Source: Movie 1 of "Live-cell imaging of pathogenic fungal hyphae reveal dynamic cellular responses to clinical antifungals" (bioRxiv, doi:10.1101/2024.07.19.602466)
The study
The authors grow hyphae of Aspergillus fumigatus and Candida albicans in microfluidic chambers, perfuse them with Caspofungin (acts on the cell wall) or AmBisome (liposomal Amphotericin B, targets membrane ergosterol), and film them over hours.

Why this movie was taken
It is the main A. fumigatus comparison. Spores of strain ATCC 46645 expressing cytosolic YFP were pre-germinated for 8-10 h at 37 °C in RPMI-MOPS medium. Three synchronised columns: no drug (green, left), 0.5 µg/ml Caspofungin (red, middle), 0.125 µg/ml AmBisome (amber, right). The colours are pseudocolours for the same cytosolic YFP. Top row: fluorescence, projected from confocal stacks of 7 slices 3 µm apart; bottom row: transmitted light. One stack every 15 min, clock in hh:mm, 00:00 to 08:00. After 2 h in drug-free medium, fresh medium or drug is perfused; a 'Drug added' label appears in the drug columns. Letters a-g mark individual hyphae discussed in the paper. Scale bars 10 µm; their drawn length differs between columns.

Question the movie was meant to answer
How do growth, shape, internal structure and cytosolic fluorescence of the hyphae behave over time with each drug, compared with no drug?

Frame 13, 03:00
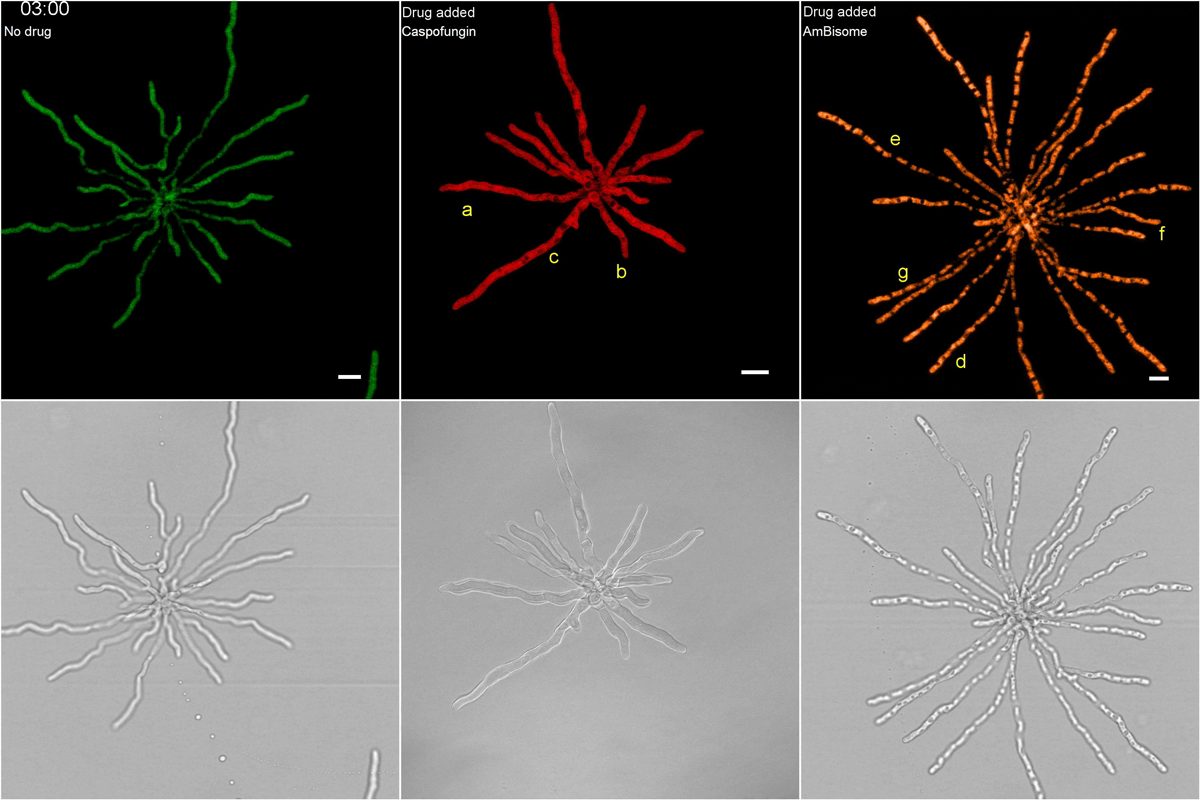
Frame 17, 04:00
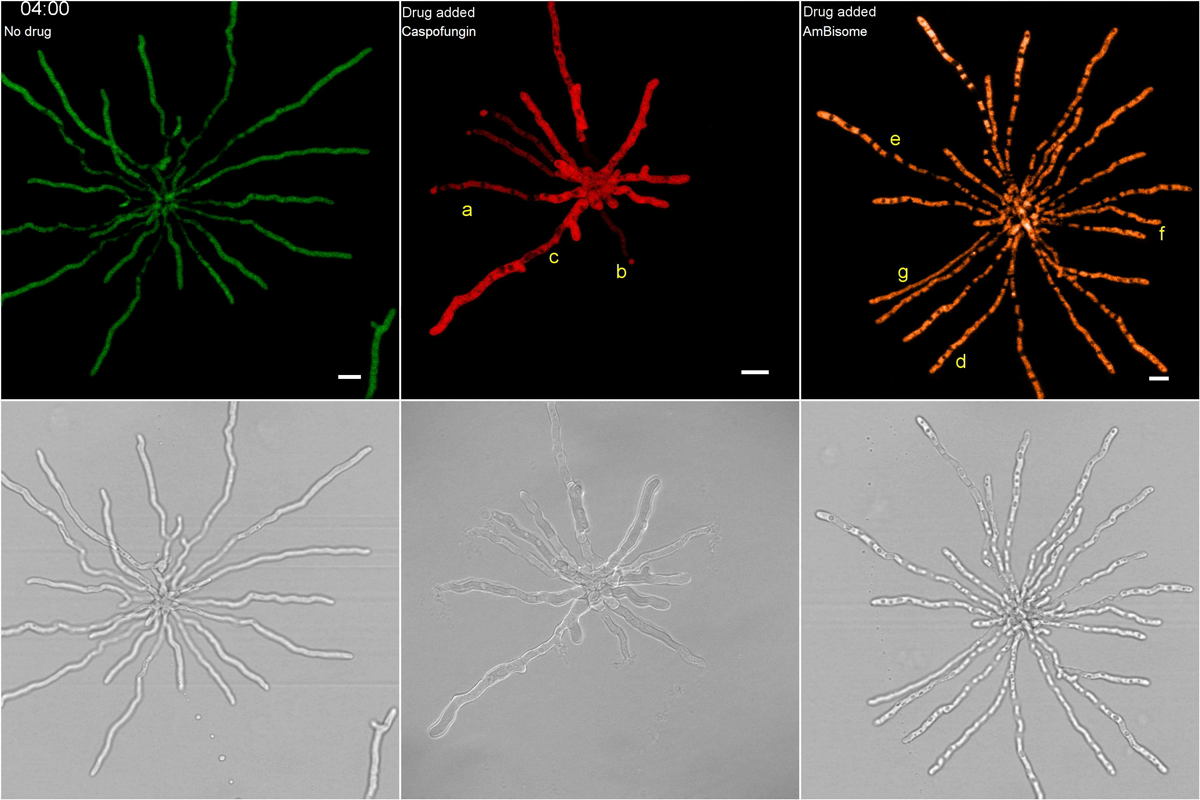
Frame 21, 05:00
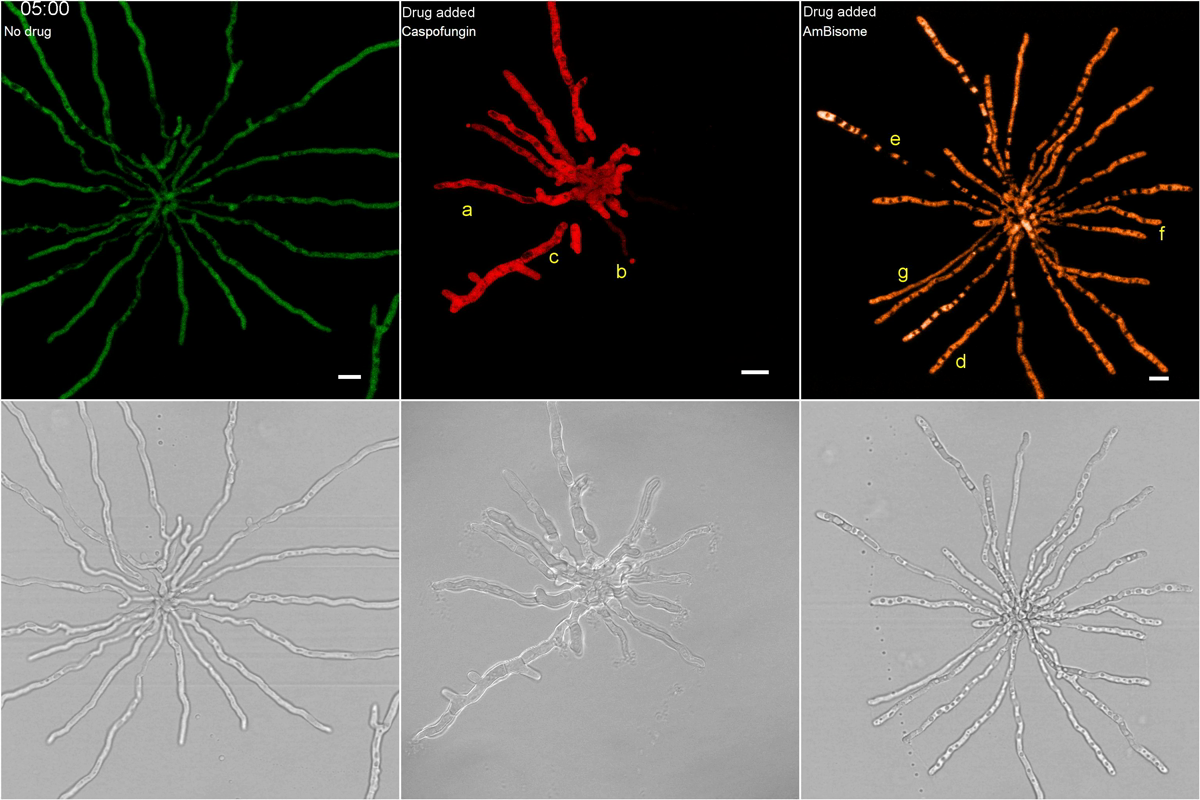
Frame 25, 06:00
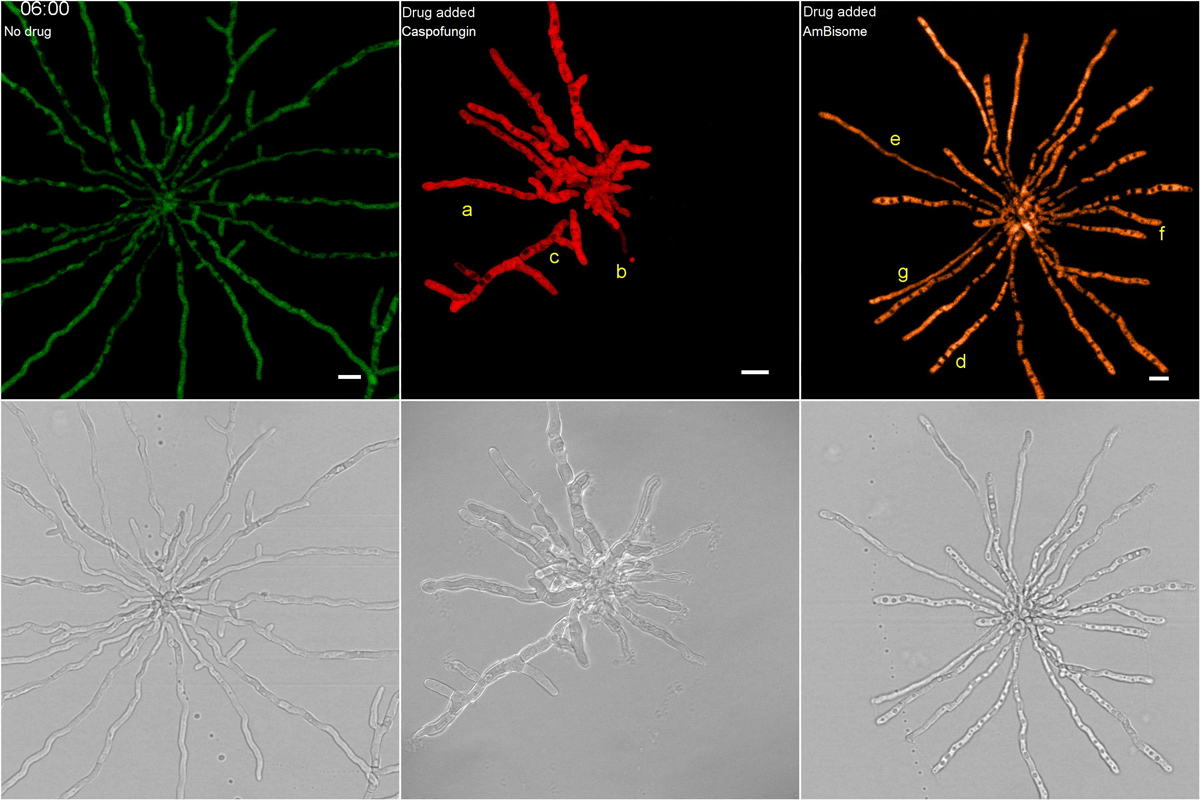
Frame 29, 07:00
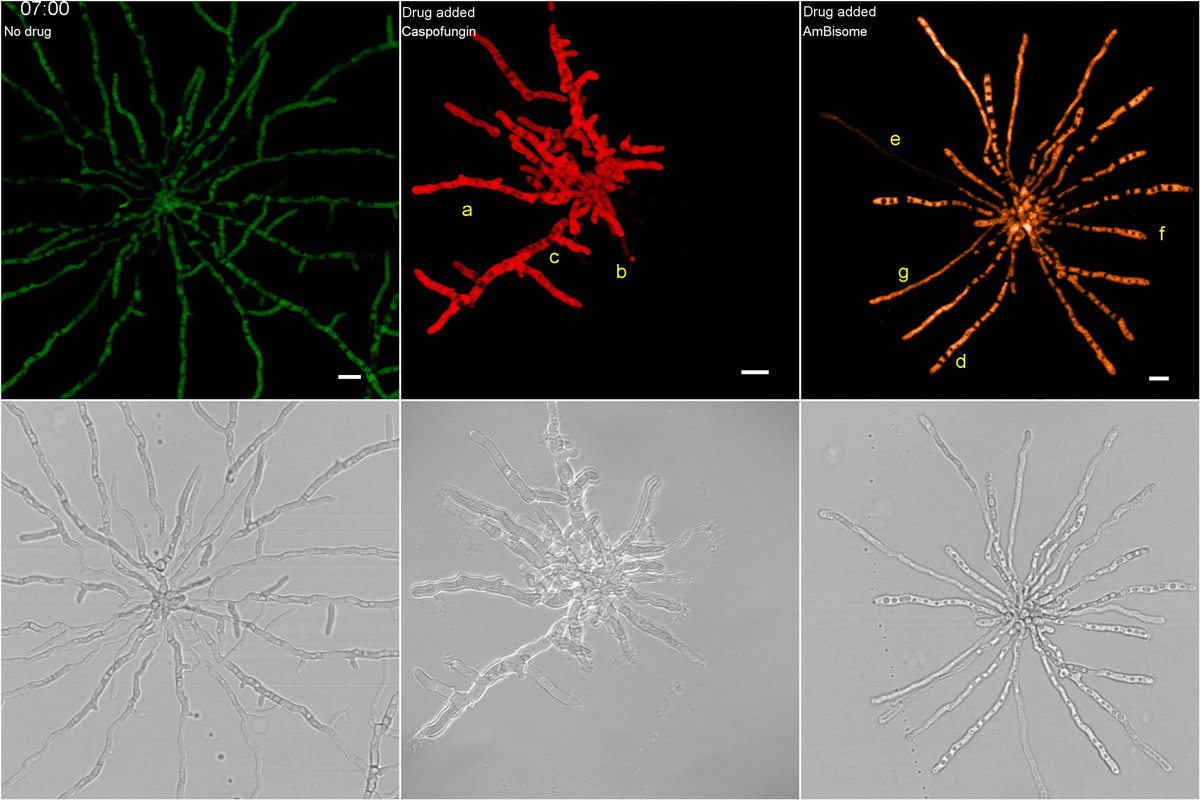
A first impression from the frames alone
Lysed hyphae refill along the whole old tube over hours, then restart the old apex. The frames show a losing most YFP within one step by 03:15, then brightening along its length through 05:00 with a stationary apex, and extending about 5 µm past that apex by 06:00. Two neighbours do the same. Caspofungin is known to cause tip lysis followed by regrowth as a new hypha inside the dead one, but here no advancing internal front is visible. Inference: the compartment kept or rebuilt a continuous membrane, resealed its wound and was resupplied by flow through reopened septal pores, by new YFP synthesis, or both. That would be repair of a burst cell rather than replacement. A thin internal hypha that filled the tube within one 15 min step remains possible.

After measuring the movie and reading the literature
Burst fungal filaments refill and regrow (already reported)
Three of at least eight drug-burst mould filaments in this movie brightened again along their whole old tube over one and a quarter to three hours and regrew at or beside the old tip, a behaviour the source paper already names 'resuscitative growth'.

When Caspofungin weakens the wall of an Aspergillus fumigatus hypha, the growing tip can burst. The usual account is that the lost compartment is sealed off at its septum and a new hypha grows into the dead tube. The first reader saw burst tubes that brighten as a whole and restart growth.

The pixels bear this out for three tubes, of at least eight tips seen to lose their signal; the other five stay lost. Hypha a drops to 25% of its cross-section YFP between 03:00 and 03:15, as debris appears at its tip. It is back to 82% at 05:00 and 100% at 06:00, with its width restored, and its tip gains about 4 µm. Two neighbours, lysed at 03:30 and 04:00, also recover. Drift is small and an unlysed hypha stays bright, so focus or gain does not explain it.

The main objection is a hidden new hypha. In b, where one does enter the dead tube, the kymograph shows its edge moving outward. In the three refilling tubes there is no edge. Filling within one 15 min step remains possible.

Some results cut against a simple picture. The first jump in a, at 03:30, is shared by b, which never recovers, and is followed by a plateau. Neighbour n1 regrows beside its tip, not clearly from it. The other movies support the behaviour less strongly than they first seemed to: in S2 one tube of four recovers fully after losing only about a third, one recovers partly, and two stay dark; the S3 tube lost about half.

The mechanism is untested. Dark voids and re-expanding contents fit a surviving protoplast, but nothing marks the membrane. Even brightening cannot separate septal inflow from synthesis, since diffusion would level the tube within minutes. One dead S2 tube lights briefly as the compartment behind it empties, so contents can cross, but it does not recover.

None of this is a new finding. The preprint describes the same hypha a, names resuscitative growth, contrasts it with intrahyphal growth and counts three such tips here. The journal version reports 33 of 81 lysed tips. What remains is a refilling curve, a front test with a positive control, and a restart time for a of 135-150 min against the stated 75 min. The observation is sound; as a discovery its interest is low.

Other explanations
1. A new hypha inside the old tube. For: one that filled the tube within a single 15 min step is not excluded. Against: no edge in 3 of 3, full width, no second tip in transmitted light; in b such growth is fully bright and slow. About 0.05.
2. Focus or depth change. Against: debris, stable neighbour, three tubes at three different times. Under 0.02.
3. YFP quenched by acid or chloride and later unquenched. Debris and bright balls show real loss; a partial contribution is untested. About 0.1.
4. Passive leak from the next compartment into a dead tube. For: the S2 frame 14 event and the frame 15 jump in b show brief signal in non-recovering tubes. Against: both vanish within a step, whereas the three tubes gain for hours and grow. About 0.03.

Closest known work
Nearest, opened: PMC12884456 (J Microsc 2025), the journal version with the same movie. It reports resuscitation in 33 of 81 lysed tips, 4 biological replicates, delay 45 min to 9 h, extracellular signal in 10 of 33 without significant effect on timing. Same: phenomenon, hypha, contrast with intrahyphal growth. Left as new: only the per-tube curve and the front test.
PMC11069582 (opened, passages): septal plugging and intrahyphal hyphae after tip lysis; refilling not described in the passages read.
PMC13321839 (opened by keyword): only reference-list hits; no recovery of burst compartments seen.
PMC5610538: could not be opened; cited for intrahyphal regrowth.
PMC5519613: abstract only; A. niger apical compartments may keep growing after the second compartment is cut.

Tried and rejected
First kymographs had wrong panel offsets; redone in a check with an overlay check. First scale-bar search caught the panel edge; replaced by a check. Fixed-box percentiles for S2 and S3 were replaced by tube kymographs, which narrowed the S2 b claim from refilling to partial. Proximal-to-distal gradient as a sign of inflow: inconsistent (n2 slightly brighter at base, a mid-tube, n1 flat); S2 b is brighter at the base, which fits inflow but is one partial case. Residual signal as predictor of fate: b 18%, n1 20%, a and n2 25%, too close with four tubes. Disappearance of the tip ball as predictor: contradicted by n1.

